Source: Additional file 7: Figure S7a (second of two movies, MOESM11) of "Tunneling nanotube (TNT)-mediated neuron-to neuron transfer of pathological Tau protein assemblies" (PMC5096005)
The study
The authors use mouse neuronal CAD cells and rat primary cortical neurons to ask how Tau, the Alzheimer's disease protein, relates to tunneling nanotubes (TNTs), thin actin-containing bridges between cells.

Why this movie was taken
It is part of the live imaging of added Tau fibrils in CAD cells. Cells carried a lentiviral vector for GFP-actin; 48 h later they were given 1 µM human Tau fibrils labelled with ATTO 568 for 6 h, then rinsed and filmed. Spinning disk confocal, 63× oil lens, one focal plane. The file is a single greyscale panel of 40 frames, with no clock, label or scale bar visible in the frames supplied. Which channel is shown is not stated; the many bright dots suggest the Tau fibril channel, but this is unsure. A related figure gives 6 s between images over 5 h 33 min; whether this applies here is unsure.

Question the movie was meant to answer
Do the labelled Tau fibrils change position over time, and if so, where and how, relative to the cells and any thin connections between them?

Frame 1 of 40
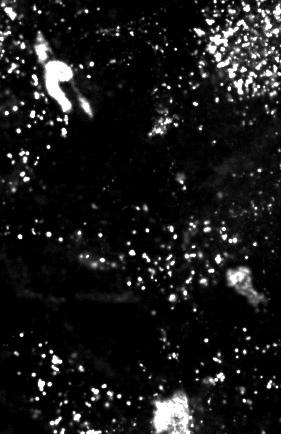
These are CAD cells, a mouse neuronal line, that have spent six hours with extracellular Tau fibrils and were then rinsed. In other cells, Tau aggregates bind cell-surface heparan sulfate proteoglycans and are taken up (PMC11710292); Tau aggregates have also been found inside tunneling nanotubes joining neuronal cells (PMC7721367). The experiment asks whether fibrils move within cells, and whether any travel along such bridges.

The puncta are ATTO 568-Tau: a companion recording of the same field shows these dots together with actin. The actin places them in cells. The region packed with Tau belongs to a broad, spread cell, and the speckled mass sits at that cell's spiky lower corner. From this corner a thin, straight actin bridge runs to the margin of an elongated, moderately loaded cell, and several small Tau puncta already lie on it or at its foot. The string of puncta in the lower dark gap lies instead in a wide, actin-rich neck below the elongated cell, not on a nanotube.

The curved body and other large masses are far bigger than endosomes and may be fibril clumps or debris. Membrane is not marked, so internalized and surface-bound Tau cannot be told apart. Movement cannot be judged from one frame.

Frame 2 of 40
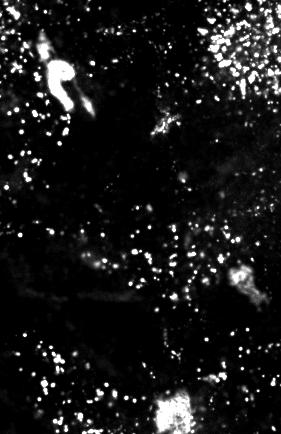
The Tau puncta behave like two populations: most stay in their local groups, while some shift against their neighbours. The curved body, its tapered companion and the large irregular mass all moved together by the same small amount, so that shared displacement is stage drift rather than transport.

Beyond the drift, the farthest small punctum on the actin bridge steps away from the elongated cell toward the loaded cell's corner, while the one behind it and the one at the bridge's foot hardly move. Unequal steps on one line suggest separate cargoes rather than a shift of the whole bridge, though a single step proves little. Several puncta beside the curved body have also regrouped: an elongated spot there now looks like a cluster of two or three. In the heavily loaded cell the pattern is rearranged, but crowding prevents matching of individuals. This fits fibril-filled endosomes or lysosomes jostling in cytoplasm, though movement through the focal plane could look the same.

The curved body keeps its shape, which favours an inert clump or debris. A faint strand links it to the tapered body in both frames, with no cargo visibly moving along it.

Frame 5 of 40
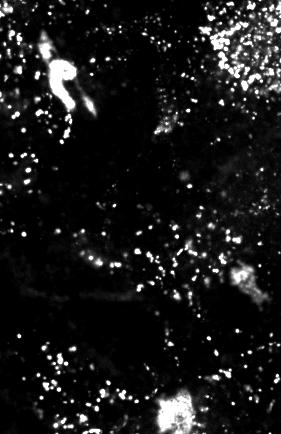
Tau cargo advances along the actin bridge between the elongated cell and the loaded cell. Its faint front punctum gains ground in every frame beyond stage drift and is now about midway, while the next one creeps after it and a brighter one waits at the foot. Steady progress in one direction suggests directed transport rather than random jostling, though frame spacing is too uncertain to give a speed.

Elsewhere, below the dark gap, a punctum at the edge of a small cluster moves away from it toward the gap in every frame, with its largest step last and against the drift. Inside the gap, the small branched cluster at the lower end of the string becomes a compact spot that creeps back along it. Actin in the same field shows this string within a wide, actin-rich neck, and the short oblique row nearby on a bright actin spike, so neither marks a nanotube. Nothing has yet crossed between cells.

The speckled mass at the loaded cell's corner loses about a fifth of its Tau signal, through dispersal or loss of focus.

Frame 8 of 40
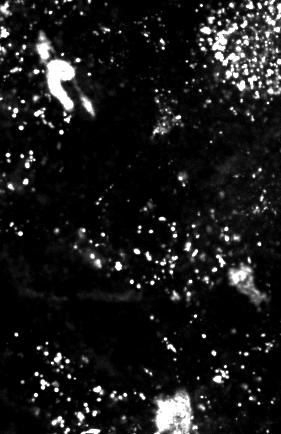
Tau cargo gathers at the foot of the actin bridge. A bright punctum that had sat just inside the elongated cell's margin is gone, and a second one now stands beside the bead at the foot, so it has probably run there. Farther along, the faint front punctum passes the midpoint and keeps going, while the bead between holds or slips back slightly.

Tau puncta trailing from the lower end of the curved body form a file and redistribute along it. The leading punctum first draws back slightly, then advances while the clump behind it stretches into a row of three. By frame 8 only one bright spot remains on the line, with faint, elongated smears beyond it, so some cargo has probably left the focal plane or run quickly enough to blur. Actin in the same field places this file inside a broad cell near its free margin, so this is traffic within one cell and not on a nanotube.

The cluster in the lower neck lengthens along its existing course. The heavily loaded cell keeps rearranging in place. The speckled mass at its corner brightens only slightly, which leaves its earlier fading unexplained.

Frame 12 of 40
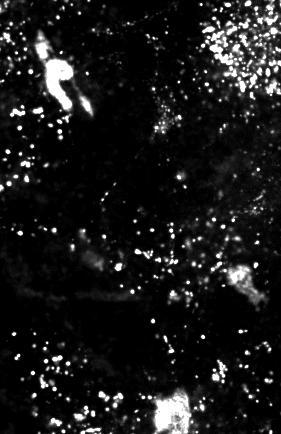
A small convoy of Tau cargo has now formed on the actin bridge. Two bright beads leave its foot behind a third, so three stand in a row on the elongated cell's end, and the faint punctum ahead of them is about two thirds of the way to the loaded cell. The bridge swings sideways at the same time, but the beads also gain distance along it by unequal amounts, so swinging alone does not explain their advance.

In the lower neck, the file comes apart along its own length. The rod-like cluster first straightens, then breaks into beads. By frame 12 it forms two clumps, the upper one shifting back along the line while the lower holds its place. The round punctum at the top of the file barely moves, so drift cannot explain the separation. This fits endosomes or lysosomes moving independently inside the broad neck. The neighbouring oblique row fades, through dispersal or loss of focus.

Below the curved body, a row of puncta reappears where one remained, so the earlier loss need not mean cargo had run away. The loaded cell continues to reshuffle without any clear net export.

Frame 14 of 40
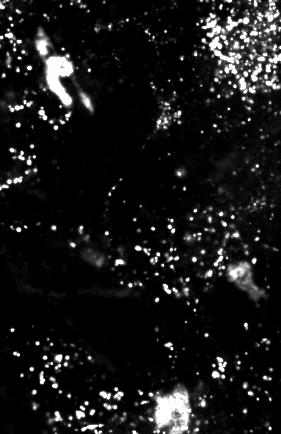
The convoy of Tau cargo moves up the actin bridge away from the elongated cell. All three bright beads advance beyond drift and keep their order, and the faint punctum ahead is now more than three quarters of the way to the loaded cell's corner. Every visible step on the bridge is in the same direction, as directed transport toward one cell would give. Motors on actin or on microtubules could do this, and the bridge itself also shifts sideways, so the motor cannot be named.

Tau also leaves the file in the lower neck. The round punctum at its top, until now almost fixed, edges away and then takes a much larger step toward the group above. The slow-then-fast course fits an endosome or lysosome pausing before a motor-driven run. The next bead also follows at first but then cannot be matched, so the two may have exchanged places. This neck is wide and rich in actin, so the movement may well stay within the elongated cell.

Beneath the curved body, the row opens into an arc, which suits the curved cell margin seen in the actin.

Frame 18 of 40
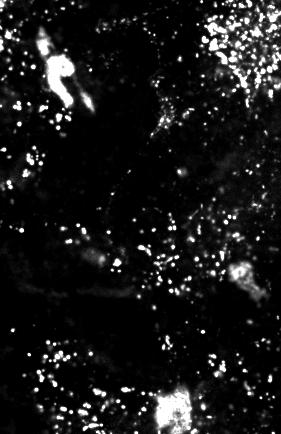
Tau cargo reaches the loaded cell. In frame 15 two beads of the convoy run together into one elongated spot; a frame later one bead remains there and a bright one lies close to the loaded cell's corner, which it meets by frame 17. The simplest reading is that one bead overtook the leader and covered about 40% of the bridge in one frame. The faint punctum ahead of it brightening as it came into focus is the alternative. The leader then creeps on, while the last bead stays parked near the foot. Such different behaviour on one track argues for separately driven vesicles.

In the lower neck, the punctum that had approached the group above steps back and then stays nearly parked, so that approach was a reversal, if this is the same punctum. Farther down, the cluster opens into a loose, ring-like set of puncta, then closes into a compact, lengthened group. Spreading sideways like this needs more room than a nanotube offers and fits the wide neck that actin outlines.

The speckled mass is the corner of the loaded cell from which the bridge starts, so its beaded tail marks the bridge's end rather than a swelling along a longer process.

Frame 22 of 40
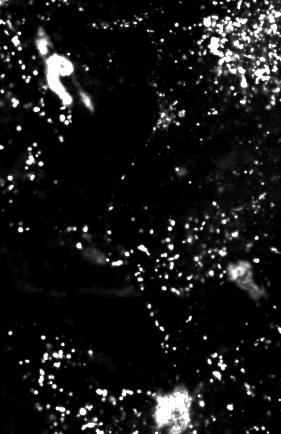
On the actin bridge, Tau traffic keeps one direction. The leader advances a little in every frame, while the last bead, parked near the elongated cell, waits until frame 20 and then runs, closing most of the distance between them. The bead that had reached the loaded cell's corner moves on into the speckled cluster there. Individual cargoes can therefore be followed on this thin connection, and each pauses and runs on its own schedule. The bridge's actin signal has meanwhile faded strongly although actin elsewhere has not, so the bridge is losing actin or drifting out of focus.

In the lower neck, Tau streams out of the cluster toward the group above. The cluster lengthens into a rod with a lower remnant; its upper members then spread out, and by frame 22 about five well-spaced puncta fill the path while a few stay behind. A column of puncta along the group's margin makes the file almost unbroken. Actin shows this file along the free edge of the neck, so it is probably traffic within one cell.

Along the neck's other edge, a small punctum or pair moves the opposite way, away from the group.

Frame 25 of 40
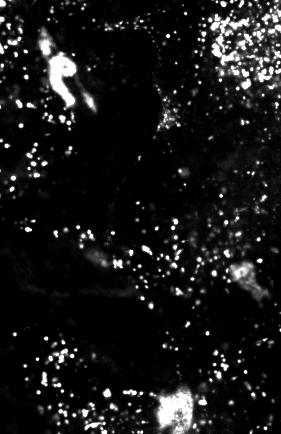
The two Tau beads on the actin bridge meet. The trailing one makes its largest step yet and comes up just behind the leader; the two then stand apart for a frame and coincide again farther along, about two thirds of the way to the loaded cell. Separate vesicles stacked on one narrow track would behave this way. Nothing follows them from the elongated cell for now, though a faint strand remains on their course. The fine puncta beyond the speckled corner line the loaded cell's curved margin, as the actin shows.

In the lower neck, the Tau-laden vesicles quickly vacate their file, probably by running toward the group above. Within one frame the well-spaced row is replaced by one bright, elongated clump near the group's margin. That clump then loosens into two rounder puncta, while a small set stays behind at the far end. Individuals cannot be traced through the fast step, and some may have left focus.

Along the neck's other edge, the punctum moving away from the group draws out into a short string and then becomes compact well down the neck, so traffic there runs in both directions at once.

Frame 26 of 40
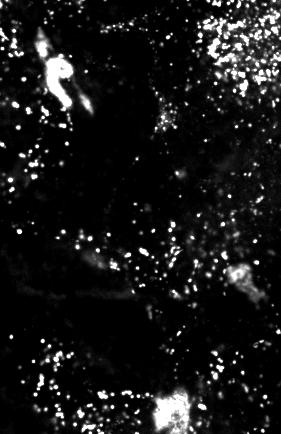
Tau cargo crosses part of the lower neck toward its far end. Along one edge of the neck, the compact punctum that had left the group above takes another step away from it and nears the far-end cluster. Along the other edge, cargo clears near the group: one of two puncta is gone and a bright spot sits on the margin, consistent with a short run toward the cell, while the other gives way to a dim, elongated smear, as expected if a vesicle moved during exposure or sank from focus. Opposite traffic on the two edges fits independent vesicles in a broad neck.

Beneath the curved body, the short rod of cargo draws out into a line of beads. Farther along that cell's margin, a close pair splits: after drift correction, one member moves toward the curved body and a dimmer one moves away. Opposite motion of neighbours points to independent, probably microtubule-based transport rather than movement of the cell as a whole.

On the actin bridge, the two beads remain nearly stacked and parked, and the strand behind them dims. No further arrival at the loaded cell is seen.

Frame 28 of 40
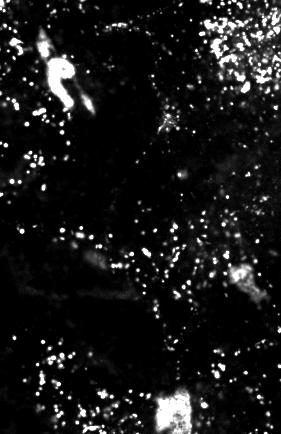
A Tau punctum completes a run along one edge of the lower neck: having left the group above, it keeps moving in every frame and joins the far-end cluster. The other edge refills, so part of the clearing I described last time was probably loss of focus rather than delivery into the group. The dim smear near that group stays in place for a frame, then gives way to two or three sharp puncta with fainter ones beyond, again forming a file toward the same cluster. Vesicles re-entering from the group's margin would look the same.

On the actin bridge, the parked bead resolves into the pair that had met there, and the two separate. One advances to about three quarters of the way toward the loaded cell, whose corner sends a beaded tail down the same course, while the other holds back. Stacked vesicles moving independently on one bridge would explain this, though neither reaches the corner in this interval.

Beneath the curved body, two puncta converge into a short row while a nearby pair splits and then holds its new spacing. Such opposing short runs are local, probably motor-driven shuffling rather than export.

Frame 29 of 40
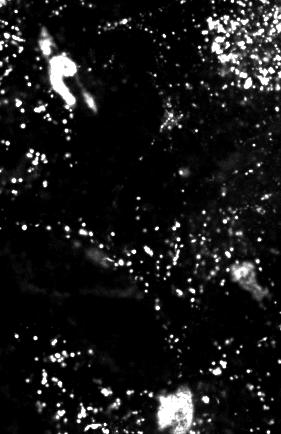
Tau cargo makes another run along the actin bridge. The leading bead of the pair that had just split covers nearly half the remaining distance to the tail of the loaded cell's corner, well beyond stage drift, while its partner creeps the same way. Unequal steps on one course argue against the whole bridge simply shifting, and fit separate endosomes or lysosomes with different motor activity. The leading bead is elongated along the bridge, perhaps from movement during exposure, and it still has not reached the corner.

In the lower neck, the two puncta nearest the group above draw closer together as the farther one moves toward the group, while the far-end cluster loosens and stays behind. Beneath the curved body, an elongated spot resolves into two, one nearer the body's tip. A punctum lower in the file also shifts toward the body, and another appears beyond the file's lower end. Vesicles there seem to share a track but move independently, with no visible transfer to another cell.

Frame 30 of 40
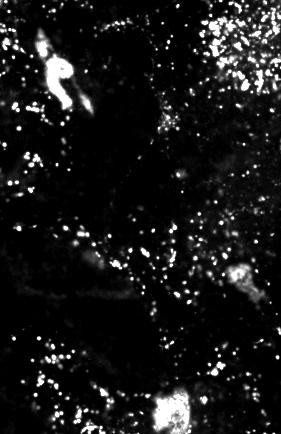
Tau cargo on the actin bridge slows after its run: both beads barely gain on the loaded cell's corner once drift is removed, and neither joins it. This suggests motor-driven endosomes pausing between bursts. The lower beads fade while faint dots stay on the same course, so the track outlasts the cargo in focus. Beyond the corner, puncta again line a beaded arc that follows the loaded cell's curved, actin-marked margin, so this is cargo within that cell rather than a continuation of the bridge.

Beneath the curved body, the upper beads hold their places while those farther down dim, elongate or vanish, as expected from motion blur or focal loss. Nearby, a clump opens into a row that almost joins this file in an arc, within the cell body. Lower in that cell, a doublet and a smaller spot, if correctly matched, approach from opposite directions, implying independent transport.

In the lower neck, the pair near the group lengthens slightly toward the far-end cluster. No arrival in another cell is visible in this frame.

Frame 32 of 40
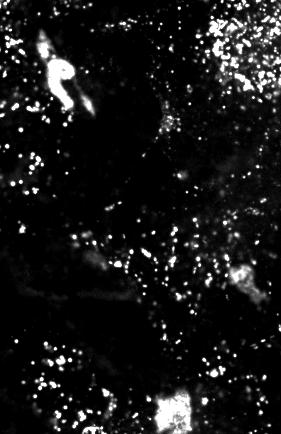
A second Tau bead arrives at the loaded cell's end of the actin bridge. The leading bead advances until it can no longer be separated from the tail of that cell's corner, while the trailing one makes up some of the gap behind it. This bead can be followed almost frame by frame from near the elongated cell, which makes it the clearest case of Tau carried along a thin connection. An elongated pair of puncta appears at the bridge's foot, but the actin places it just inside the elongated cell's margin, so it has not entered the bridge.

In the lower neck, cargo now runs away from the group above. The pair parked near that group gives way to a bright bead much closer to the far-end cluster, a step well beyond drift. That bead then slows while a punctum from the cluster appears to move up toward it, and by frame 32 the two form a short file. Opposing movements on one course fit endosomes or lysosomes using motors of either polarity. Only dim spots occupy the vacated stretch, perhaps out of focus. This two-way traffic weakens the idea of steady return to one cell body.

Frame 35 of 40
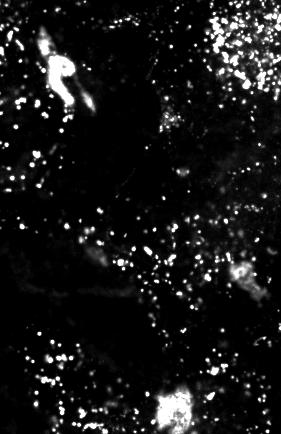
The leading Tau bead merges with the speckled corner of the loaded cell, so a second cargo has travelled the actin bridge nearly from end to end. The trailing bead follows, now about three quarters of the way, still moving only toward that cell. Behind it a fine, unbroken strand of Tau appears on the bridge's course; fibrils coating the bridge or cargo blurred by movement could give this signal. The pair near the foot separates within the elongated cell's margin: one member stays there, and the other probably moves away along that cell's edge, so it did not follow the beads.

In the loaded group of puncta below the curved body, scattered vesicles draw into a compact clump while two dim streaks appear nearby, as vesicles on roughly parallel tracks or out of focus might. Beneath the body's tip, a punctum moves or surfaces farther out.

In the lower neck, the bright file disperses and several puncta reoccupy the stretch near the group, so traffic there remains unsettled, with no net direction.

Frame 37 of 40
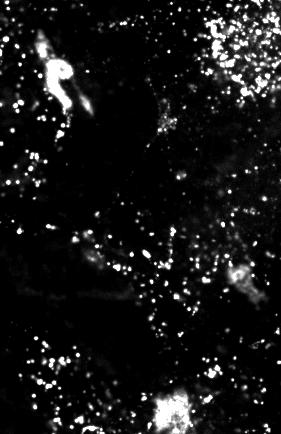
Tau cargo spreads along the file beneath the curved body, probably by independent runs on a shared track. The pair nearest the body's tip moves away from it, beyond drift. Farther out, a round punctum becomes a clump with a smear trailing away from the body, then a compact group with fainter spots beyond. The dim streak that lay farther along disappears, so it may have been a vesicle that ran up into this clump, though defocus could also hide it. Lower in that cell, the compact clump opens into two side-by-side pairs that hold their spacing, as clustered but unfused endosomes or lysosomes would.

On the actin bridge, the trailing bead advances in each frame, elongates and nears the tail of the loaded cell's corner. The strand behind it fades to a few dots. A beaded line beyond the corner follows that cell's own margin.

In the group above the lower neck, puncta align in a straight column, perhaps on a microtubule bundle. No new transfer between cells is completed in this interval.

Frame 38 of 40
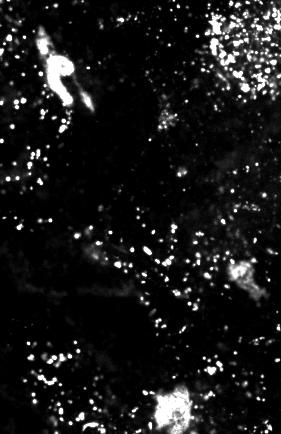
Tau cargo in the lower gap redistributes along its file again, leaving vesicles from the group's margin almost to the far-end cluster. Two sharp puncta now lie at the margin end of the file, set further toward the gap than drift predicts if they are the two that sat there before. Next to them, the bright round bead becomes a dim smear tilted along the file but hardly displaced, so it was probably moving during exposure or slipping out of focus. At the far end, scattered spots draw into a tight cluster, while the separate doublet beside it only changes shape. These are local, independent shifts, with no delivery to another cell.

The straight column in the group above breaks up, so that alignment was brief and is weak evidence for a microtubule bundle.

In mid-field, the trailing bead rounds up and gains little on the speckled mass beyond drift, another pause. The beaded line at the mass's opposite end fades. Along the heavily loaded region's lower edge, a curved streak sharpens, perhaps vesicles aligned on a cell margin.

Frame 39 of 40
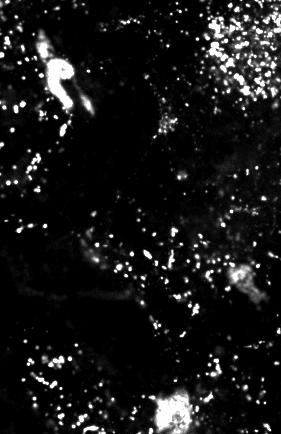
Tau cargo on the actin bridge ends its pause and runs again. Beyond drift, the trailing bead advances to the tail of the loaded cell's corner and now touches it, so a further cargo has covered the bridge, though I cannot see it enter the cell body. Like the beads before it, it has made its way from the elongated cell's side with hardly a backward step. Beyond the corner, the beaded line along the loaded cell's margin returns with a brighter punctum at its far tip.

In the lower neck, most vesicles stay put. One of the two sharp puncta at the margin end is lost and the doublet dims, while the far-end cluster only rearranges, so no directed traffic shows.

The group above forms a straight column again, from what was an oblique clump. I dismissed such alignment too quickly; its return makes a shared track more plausible. Above the large bottom mass, a compact clump opens into a bent chain, as clustered, unfused endosomes or lysosomes could.

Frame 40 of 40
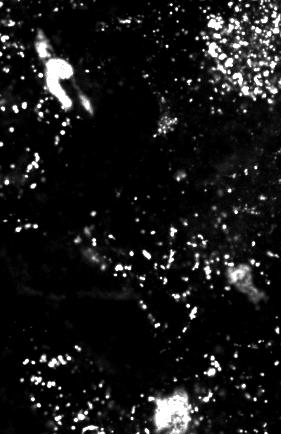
Tau cargo shifts along both files in the lower neck, but none completes a crossing. In the first file, the sharp punctum at the margin end is a pair again, so last interval's missing member had probably left focus or been hidden by its neighbour, and the far-end cluster tightens to a doublet. In the second, an elongated spot moves back toward the group while the large clump stretches toward it. The two files converge in a V, and actin in the same field shows why: they border one broad, tapering neck rather than forming two nanotubes.

Beneath the curved body, an elongated clump spreads into separate beads, the farthest lying farther out. The group's straight column persists, slightly bent, supporting a shared track. On the actin bridge, the bead at the loaded cell's corner stays put beyond drift.

Overall, Tau inside cells and the neck moves in short, reversible runs, probably in endosomes or lysosomes. On the bridge it moved one way, and cargo was carried to the neighbour's corner. Entry into that neighbour's cytoplasm is not resolved, because membrane is not marked.

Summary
Tau fibrils, probably in endosomes or lysosomes, move in two ways. Inside cells and wide extensions they shuffle in short, reversible runs. Along one thin actin bridge they travel one way, from an elongated, moderately loaded cell to the corner of a heavily loaded neighbour. A companion recording of the same field confirms that these puncta are Tau and shows the actin. The time scale is not confirmed, so times are frame numbers (40 frames at 6 s would be about 4 min).

The bridge is present from frame 1, with a faint punctum already on it. Three brighter beads line up on it by frames 11–12. One probably runs ahead to the loaded cell's corner by frame 17; the next merges with that corner around frame 33, and the last touches it at 39. In the lower neck, the file breaks into beads by frame 12, strings toward the group above around 22, clears by 26, refills by 28 and reverses by 32, while one punctum crosses the other way between frames 24 and 28. The curved body and large masses keep their shape and move only with the stage, as inert clumps would.

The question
Yes. Tau puncta change position within cells, in the actin-rich neck, and along a thin connection. On the bridge, beads pause and run independently, but their net motion is always toward the same cell. One bead is followed almost frame by frame from near the elongated cell until it joins the neighbour's corner; the authors' tracked version of this file marks a punctum on the same course. This supports neuron-to-neuron transport of Tau on a nanotube-like bridge.

Limits remain. Actin is visible but membrane is not, so the beads could lie inside the bridge or on its surface, and the bridge's continuity with both cells is not shown. In the speckled corner single beads are lost, so entry into the cell body is not seen. The lower neck is many times wider than the bridge, so its traffic says nothing about nanotubes.

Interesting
Traffic is one-way on the bridge yet two-way in the neck, at the same time in the same field. A bridge whose filaments share one polarity, with one motor engaged, could do this; mixed microtubule motors could explain the neck. I am sure of the motion, not of the motors. Imaging with microtubule, lysosome and myosin markers, plus nocodazole or myosin inhibition, would test it.

The receiving cell already holds far more Tau than the donor. If cargo followed load, the opposite would be expected, so bridge polarity or which cell built it may set the direction. This is one bridge, so confidence is low; scoring direction against load over many pairs would test it.

The bridge's actin fades strongly by about frame 20 while actin elsewhere does not, and its foot slides along the elongated cell toward the neighbour. Yet cargo keeps moving. The bridge may be thinning, shortening or leaving focus; z-stacks with a membrane label would decide.

